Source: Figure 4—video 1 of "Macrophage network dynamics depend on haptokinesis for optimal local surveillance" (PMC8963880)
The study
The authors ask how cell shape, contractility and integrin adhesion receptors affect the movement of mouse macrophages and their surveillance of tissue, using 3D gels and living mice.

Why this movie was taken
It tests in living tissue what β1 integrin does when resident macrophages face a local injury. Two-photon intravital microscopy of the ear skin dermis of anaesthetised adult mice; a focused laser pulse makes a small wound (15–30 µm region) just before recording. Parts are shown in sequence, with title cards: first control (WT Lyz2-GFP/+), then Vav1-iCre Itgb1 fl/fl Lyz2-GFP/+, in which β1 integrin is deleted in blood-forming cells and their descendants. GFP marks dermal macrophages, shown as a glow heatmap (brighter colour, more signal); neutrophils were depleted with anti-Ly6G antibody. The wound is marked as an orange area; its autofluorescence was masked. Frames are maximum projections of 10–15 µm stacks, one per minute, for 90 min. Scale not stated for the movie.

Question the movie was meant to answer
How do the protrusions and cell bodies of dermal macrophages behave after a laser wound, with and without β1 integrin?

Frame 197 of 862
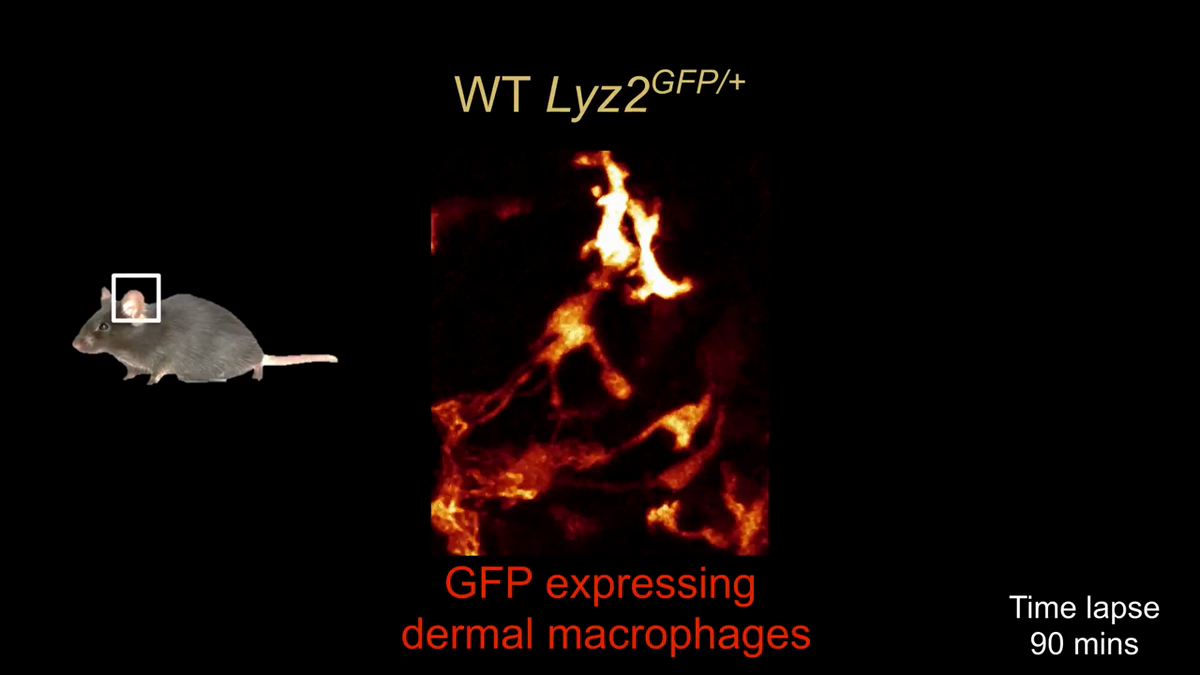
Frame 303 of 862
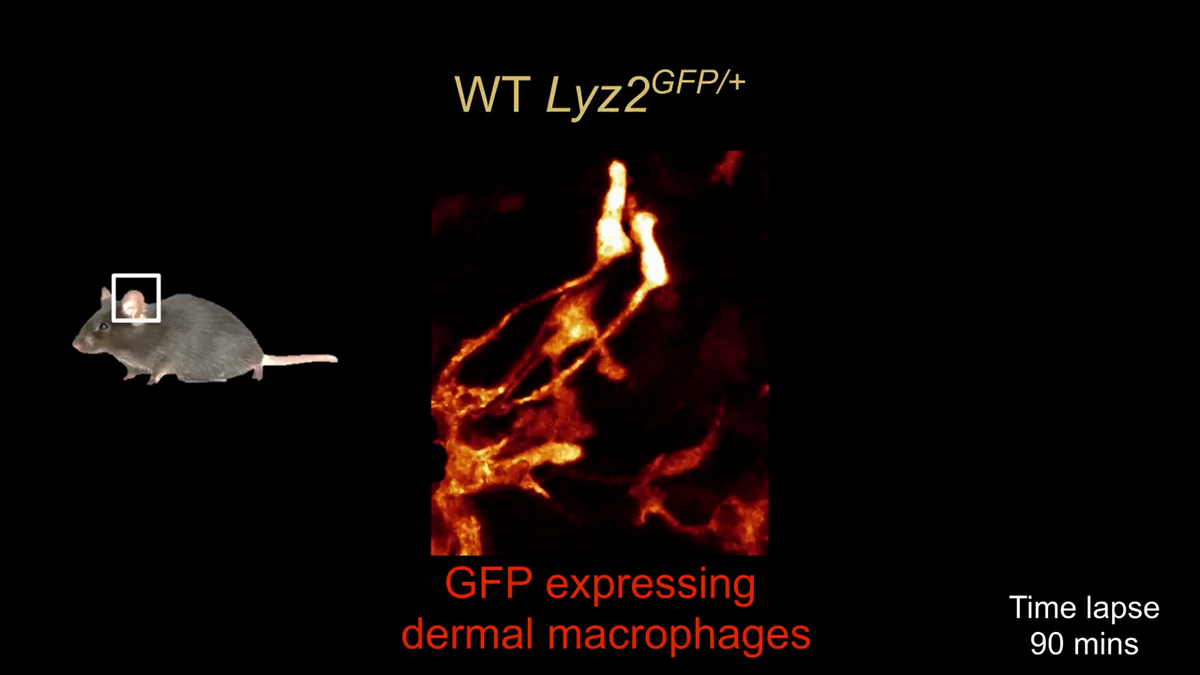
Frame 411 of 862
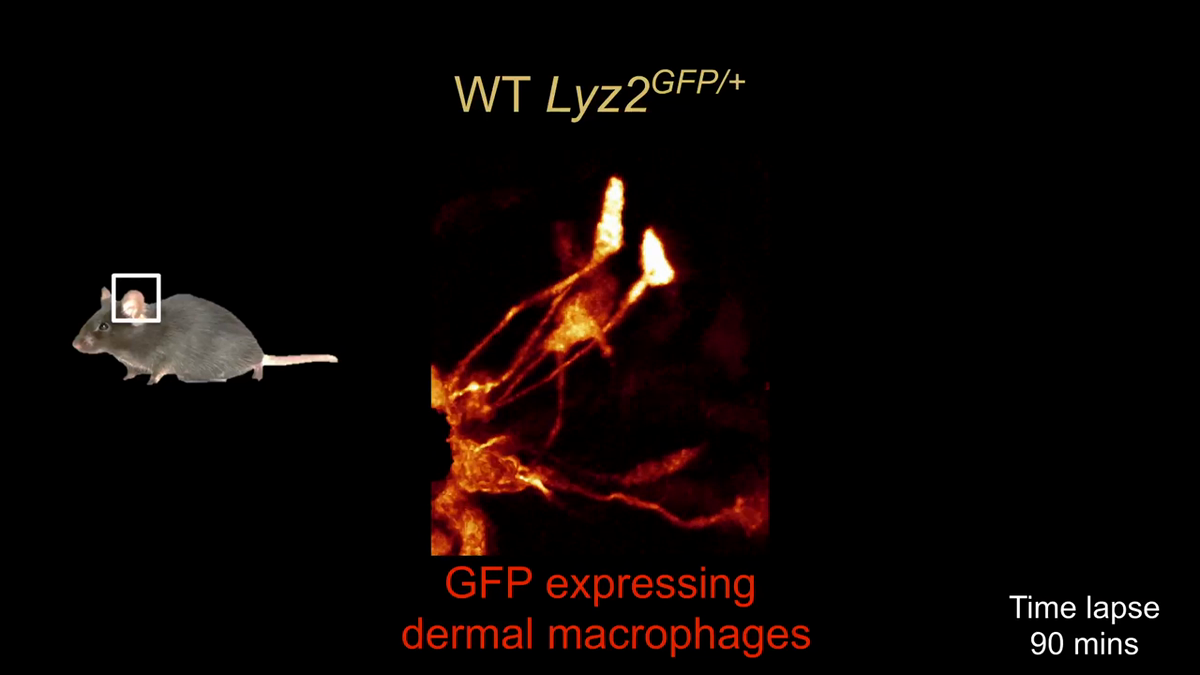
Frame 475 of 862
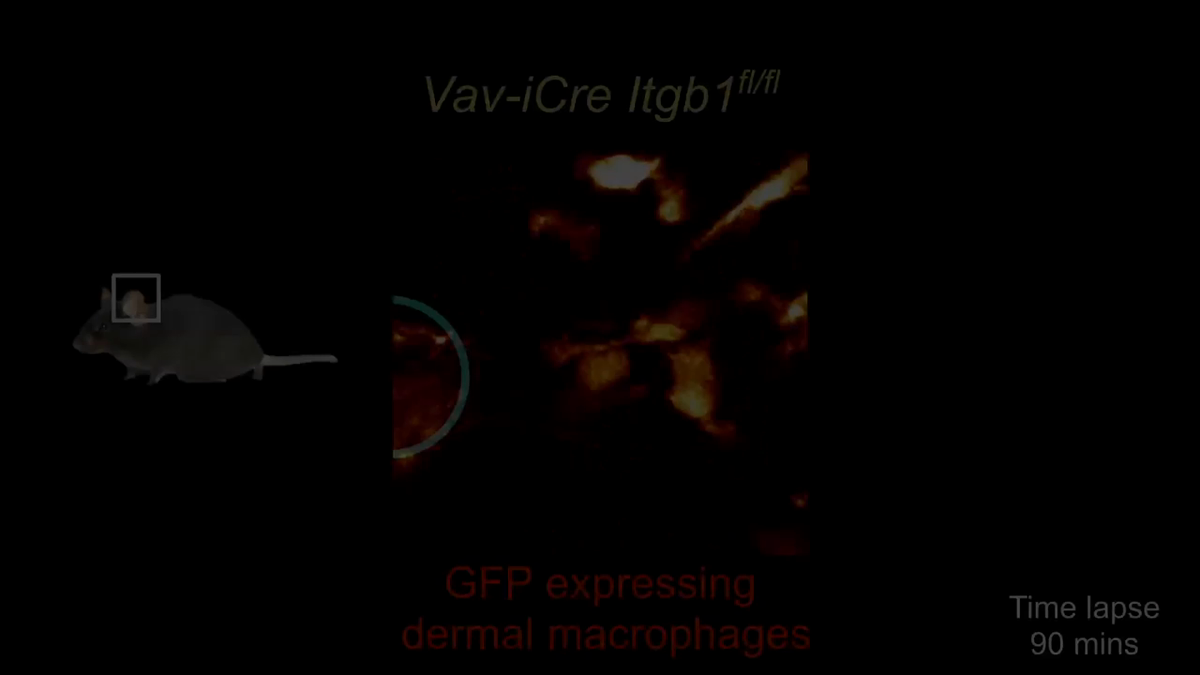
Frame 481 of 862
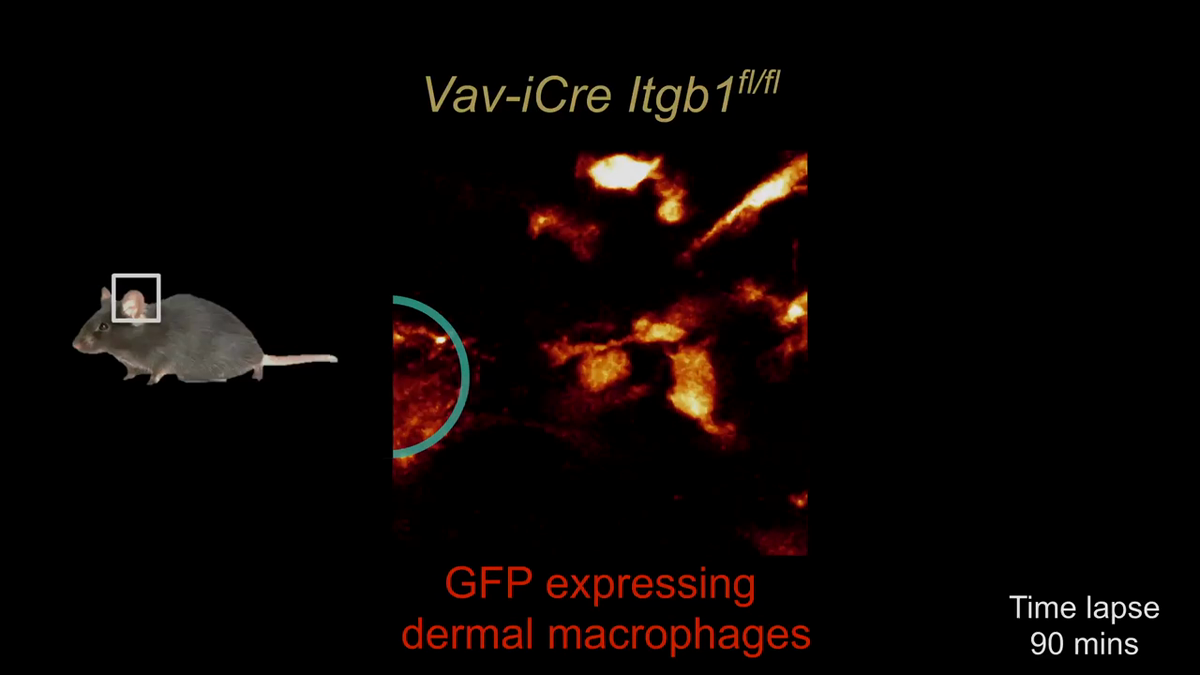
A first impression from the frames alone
Macrophages join in a staggered order over tens of minutes, perhaps by a relayed signal. Seen: in wild type the mid-field cell reaches within about 10 min, the brightest pair first explores and commits only later (217-303), and the far-edge cell sends its arm later still (313-385). In β1-deficient tissue the upper mid-field cell goes first, and the brightest and far-edge cells commit much later (649-703). Established: small molecules such as ATP diffuse over a distance of this order in roughly seconds to a minute, although breakdown limits their range. Inference: the delays seem too long for one diffusing pulse and could reflect relay by the first responders, a slower attractant, or a search phase before a cell commits. A similar order without β1 would place this timing upstream of adhesion.

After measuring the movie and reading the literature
Macrophages answer a wound at staggered times
After a tiny laser wound in mouse skin, the 14 macrophages that responded out of 15 followed in two movies (one normal, one without β1 integrin) committed to reaching for it anywhere from about 1 to 54 minutes later, roughly in order of how close their nearest arm was, which needs no relayed signal to explain it.

Resident macrophages in ear skin do not turn to a laser wound together. I followed 15 cells, 7 in wild type and 8 without β1 integrin, at one wound each. Images are one minute apart. Four of 7 wild-type cells and 1 of 8 mutant cells committed to a growing arm within 5 min; 3 of 7 and 3 of 8 committed only at 30-60 min; one mutant cell showed no arm in 90 min. The first reader's named cells and times are right.

Does distance set the order? By cell body, only weakly. In wild type two cells at 74 and 93 µm start within 2 min, and in the mutant the silent cell is only 48 µm away. Pooled within genotype, rank correlation is 0.21 (p=0.46, all 15) or 0.51 (p=0.08, 14 responders). Measured from each cell's nearest process at minute 0, order is clearer: 0.80 among 14 responders (p=0.002), 0.55 for all 15 (p=0.04), though not significant in wild type alone (0.67, p=0.10). I tried this measure second and read the tips by eye, unblinded, so it is exploratory.

I had favoured prior polarity as the cause. The test came out against it: a longer woundward process at the start did not predict earlier commitment (pooled -0.31, p=0.28). A search phase remains visible. In 6 of 6 late-committing cells a probe was read at least 10 min before commitment, and some reach out and withdraw. Without frames before the wound, such probing could be ordinary surveillance.

The simplest account is a slowly spreading or building attractant read by the nearest process, plus search. In fly wounds, cells farther away respond later to an attractant inferred to spread at about 200 µm²/min (PMC4985561). That would give roughly 10 min at 90 µm, so the later commitments need search, a rising threshold or a slower signal as well. Mutant optical flow shows inward motion moving outward in time; wild-type flow does not, but that measure also missed most of a cell visibly travelling.

Relay by first responders is neither shown nor excluded. One late arm runs beside an early responder, but two far wild-type cells start before any new arm arrives, and nothing reports signalling. The mechanism is untested, and one wound per genotype cannot place timing upstream of β1.

The paper plots arm speed and body displacement, not onset. What is left as new is a modest mouse counterpart of a known fly result, worth measuring across the authors' seven mice.

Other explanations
(1) Cell-intrinsic readiness and search time alone, with the signal already everywhere (about 30%). For: late cells probe early (6 of 6); WT far starters and the KO non-responder break distance order. Against: I tested whether cells with a longer woundward process at minute 0 commit sooner, and they do not clearly do so (rho -0.34 WT, -0.29 KO, pooled -0.31, p=0.28, n=15; responders -0.14, p=0.65). The KO top-right and right-edge cells had woundward processes (26 and 13 µm) yet committed at 20 and 46 min.
(2) Relay by first responders (about 10%). For: early arms arrive at ~10 min, before the bright pair probes at ~20; one late arm runs beside the mid cell; distance order is also what a relay predicts. Against: two distant WT cells start before any new arm arrives; order alone cannot separate relay from a slow attractant; no reporter.
(3) Self-generated gradients by attractant depletion (about 5%): in C5a, high dose delays macrophage migration. Untested here.
(4) Artefact or mixed depth (about 5%): projection hides depth, and saturation hides body detail; dim KO cells entering the slab can look late. The stagger of the main arms is visible in raw frames and cannot arise from display scaling.

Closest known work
Nearest opened: PMC4985561 (Weavers 2016). In wounded fly pupae, cells farther from the wound respond successively later; a slow attractant (about 200 µm²/min) is inferred, and ATP and H2O2 are excluded as the primary attractant. Same: laser wound, outward delay over tens of minutes, and the argument that fast diffusers do not explain it. Differs: migrating blood cells, hundreds of µm, many wounds. Left as new: the stagger in mouse dermal macrophages within ~100 µm, better ordered by nearest process than by body, and seen at one wound without β1.
PMC13061319 (opened): mouse macrophages self-generate C5a gradients and high dose delays migration; in vitro, hours.
PMC13206805 (opened): zebrafish macrophage calcium transients rise mainly within 50 µm of a wound; no relay analysis in passages read.
PMC6513965 (opened): microglial processes approach photodamage at constant velocity, which did not correlate with mean soma distance; onset stagger not addressed in passages read.
PMC7372224 (listing only): LTB4 and connexin relay in neutrophil swarms; different cell. The dermal macrophage cloaking paper (Uderhardt 2019, cited by the source) was not found as full text, so it remains an unchecked precedent.

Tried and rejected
My first reading, that prior polarity rather than distance sets the order, was tested and came out against: woundward extension at minute 0 does not predict commitment (pooled rho -0.31, p=0.28), while nearest-process distance does. It was withdrawn as the lead.
A clean body-distance law was also rejected: the KO 0.79 falls to 0.19 with the near non-responder. Counting cell pairs gives 11 concordant to 2 discordant in WT but 10 to 9 in KO, so WT pairs favour distance more than the WT rank test suggests.
Automatic tip-front tracking failed by sticking at cell bodies, and was not used. Optical flow caught the early near-wound advance (0.65 WT, 0.59 KO µm/min, minutes 5-10) but only weakly the WT travelling cell, so its WT null is not evidence. First sampling was misaligned and corrected. One guessed paper id was unrelated.

